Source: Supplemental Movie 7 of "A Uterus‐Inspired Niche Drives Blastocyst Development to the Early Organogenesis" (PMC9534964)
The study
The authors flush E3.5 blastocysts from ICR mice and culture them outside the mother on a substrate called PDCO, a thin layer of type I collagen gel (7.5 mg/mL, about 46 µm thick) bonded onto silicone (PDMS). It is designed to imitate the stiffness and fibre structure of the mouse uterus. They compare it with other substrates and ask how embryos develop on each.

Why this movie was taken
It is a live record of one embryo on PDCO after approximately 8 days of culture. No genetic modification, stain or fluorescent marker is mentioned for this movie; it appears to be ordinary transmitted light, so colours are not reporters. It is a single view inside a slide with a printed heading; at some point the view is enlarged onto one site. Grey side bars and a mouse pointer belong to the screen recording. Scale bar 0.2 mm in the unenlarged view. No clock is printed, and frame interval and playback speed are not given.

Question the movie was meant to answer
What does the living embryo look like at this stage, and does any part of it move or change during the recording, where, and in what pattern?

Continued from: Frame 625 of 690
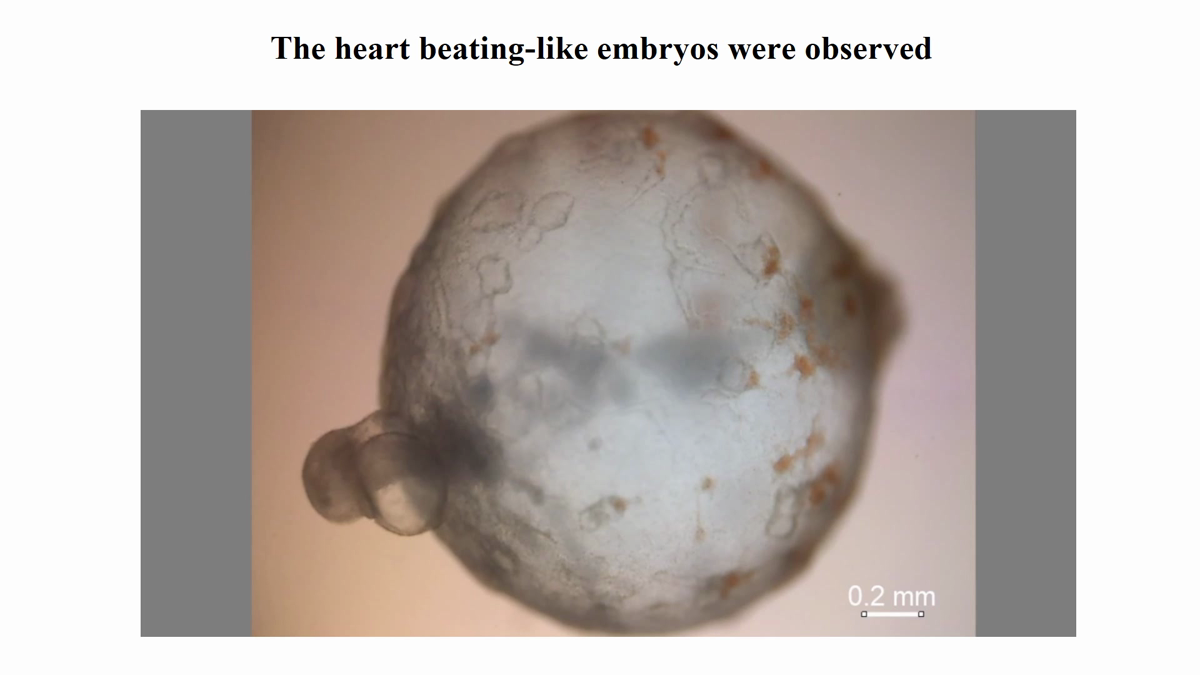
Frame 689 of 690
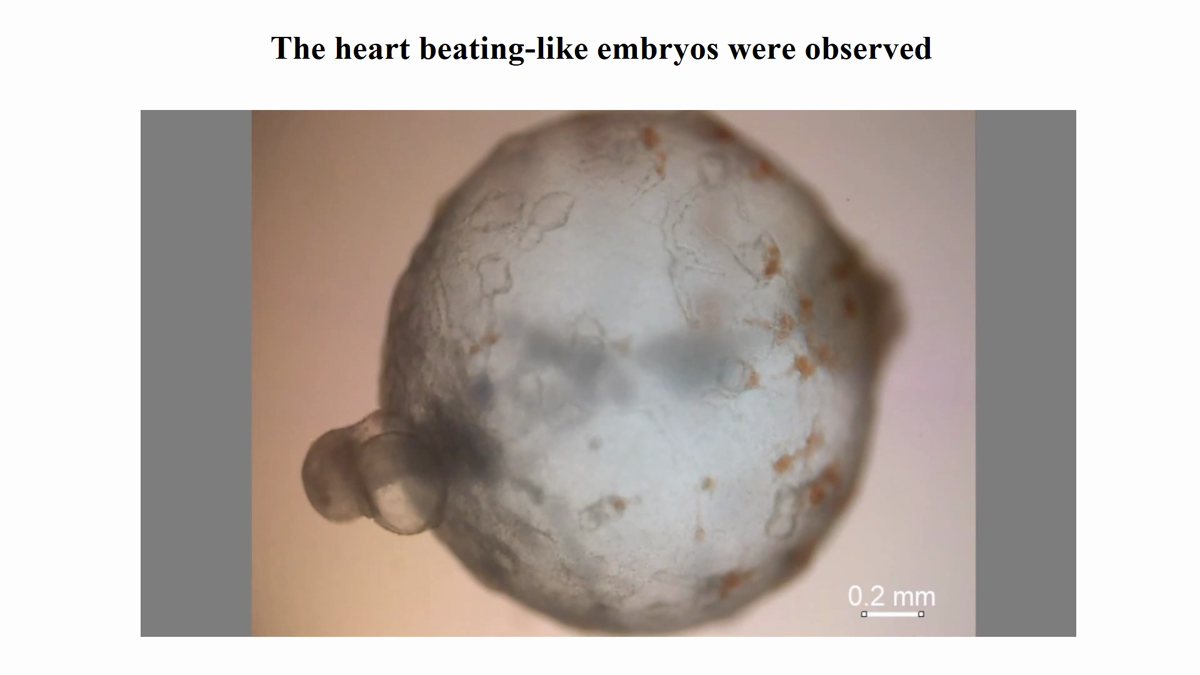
The embryo is still beating as the recording ends. Three contractions begin near frames 642, 662 and 684, and in the last frame the clear vesicle's cap is still shortened, so the movie stops within a beat. Interval and extent match those of the first beats: neither the rhythm nor the strength has visibly run down. Such steadiness fits a stable pacemaker driving coupled cells and argues against the irregular twitching of dying tissue.

The thick bulge, tinted clusters and closed loops take no active part, and nothing is seen flowing through the wall. The beat squeezes a small outgrowth but does not visibly drive a circulation.

The tissue is rhythmically contractile, probably cardiomyocyte-like. Its place in a side outgrowth, without a recognizable heart tube or body axis, leaves open whether it corresponds to a heart or to a misplaced patch of contractile mesoderm. Calcium transients and sarcomere markers would be needed to call it cardiac.

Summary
After about eight days outside the mother, this mouse embryo is a taut, fluid-filled vesicle about 1.7 mm across, and it beats rhythmically at one site. Its thin wall probably encloses fluid as a yolk sac does; layer identities are guesses without markers. A thick bulge marks one side. On the other, a dark lobe and a clear vesicle project beside a dense mass, and these outgrowths contract. Tinted clusters are embedded in the main wall, mostly toward the bulge.

No clock is printed, so times are frame numbers. The recording opens within a beat, and 32 more begin, one about every 21.5 frames, from frame 21 to frame 684. The view enlarged onto the outgrowths from about frame 158 to 255, held steady until the zoom-out that began between about frames 433 and 439, and was whole again by about 545; those size changes were shared by all tissue, while the beats moved the outgrowths against the main wall throughout. Between the first and last frames the embryo's size, beat interval and beat extent are essentially unchanged. I saw no growth, collapse or flow.

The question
The movie answers this clearly. The living embryo is a large vesicle with outgrowths and regional tinted clusters, but no recognizable heart or body axis. Part of it moves: the clear vesicle, the wall it shares with the lobe, and to a lesser extent the lobe itself. In the close view (frames 255 to 433), the clear vesicle's darker cap shortens by roughly 8 percent per beat: its top rim drops 4 to 6 µm and its lower border rises about 13 µm. The shared wall moves 6 to 9 µm toward the clear vesicle's interior, and the lobe's outer rim moves 2 to 3 µm inward. The rim facing the main vesicle stays nearly still. Shortening takes about four to six frames, relaxation six to eight, and a pause follows. Elsewhere, tissue shifts by about 1 µm or less in step, probably passively.

The pattern is regular and sustained, as in coupled, paced contractile cells, probably cardiomyocytes, but the cell type is not shown. The true rate cannot be given. If the file plays in real time at 25 to 30 frames per second, it would be about 70 to 84 beats per minute; the first cardiac contractions in normal embryos run at about 30 per minute, rising to about 60 within roughly five hours [PMC5059139].

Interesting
1. The parts of the beating site do not move together. The lobe's outer rim and the cap's top rim reach full displacement about two frames after onset, but the cap's lower border and the shared wall take four to six (close view, frames 255 to 433). Contraction may spread along the wall, or fluid and thin wall may yield slowly. I am confident of the order, not of its cause. High-speed calcium imaging would separate them, and cardiac troponin T staining would test whether the cap is cardiac.

2. The dense mass beside the outgrowths is tugged by only about 1 µm per beat (frames 335 to 421). It probably anchors the beating wall rather than driving it, though deep contractile cells could be hidden by its darkness. Confidence is moderate. Optical sections with sarcomere staining would show where contractile cells begin and end.

3. Tinted clusters crowd toward the bulge and are sparse near the beating site (frames 1, 689), and nothing moves along the closed loops in the wall. This could be regional blood formation not yet connected to a pump. I am confident of the asymmetry, but not of blood identity, and less sure the loops are vessels. Staining for embryonic globin, PECAM1 and cell death, with an injected tracer, would test it.

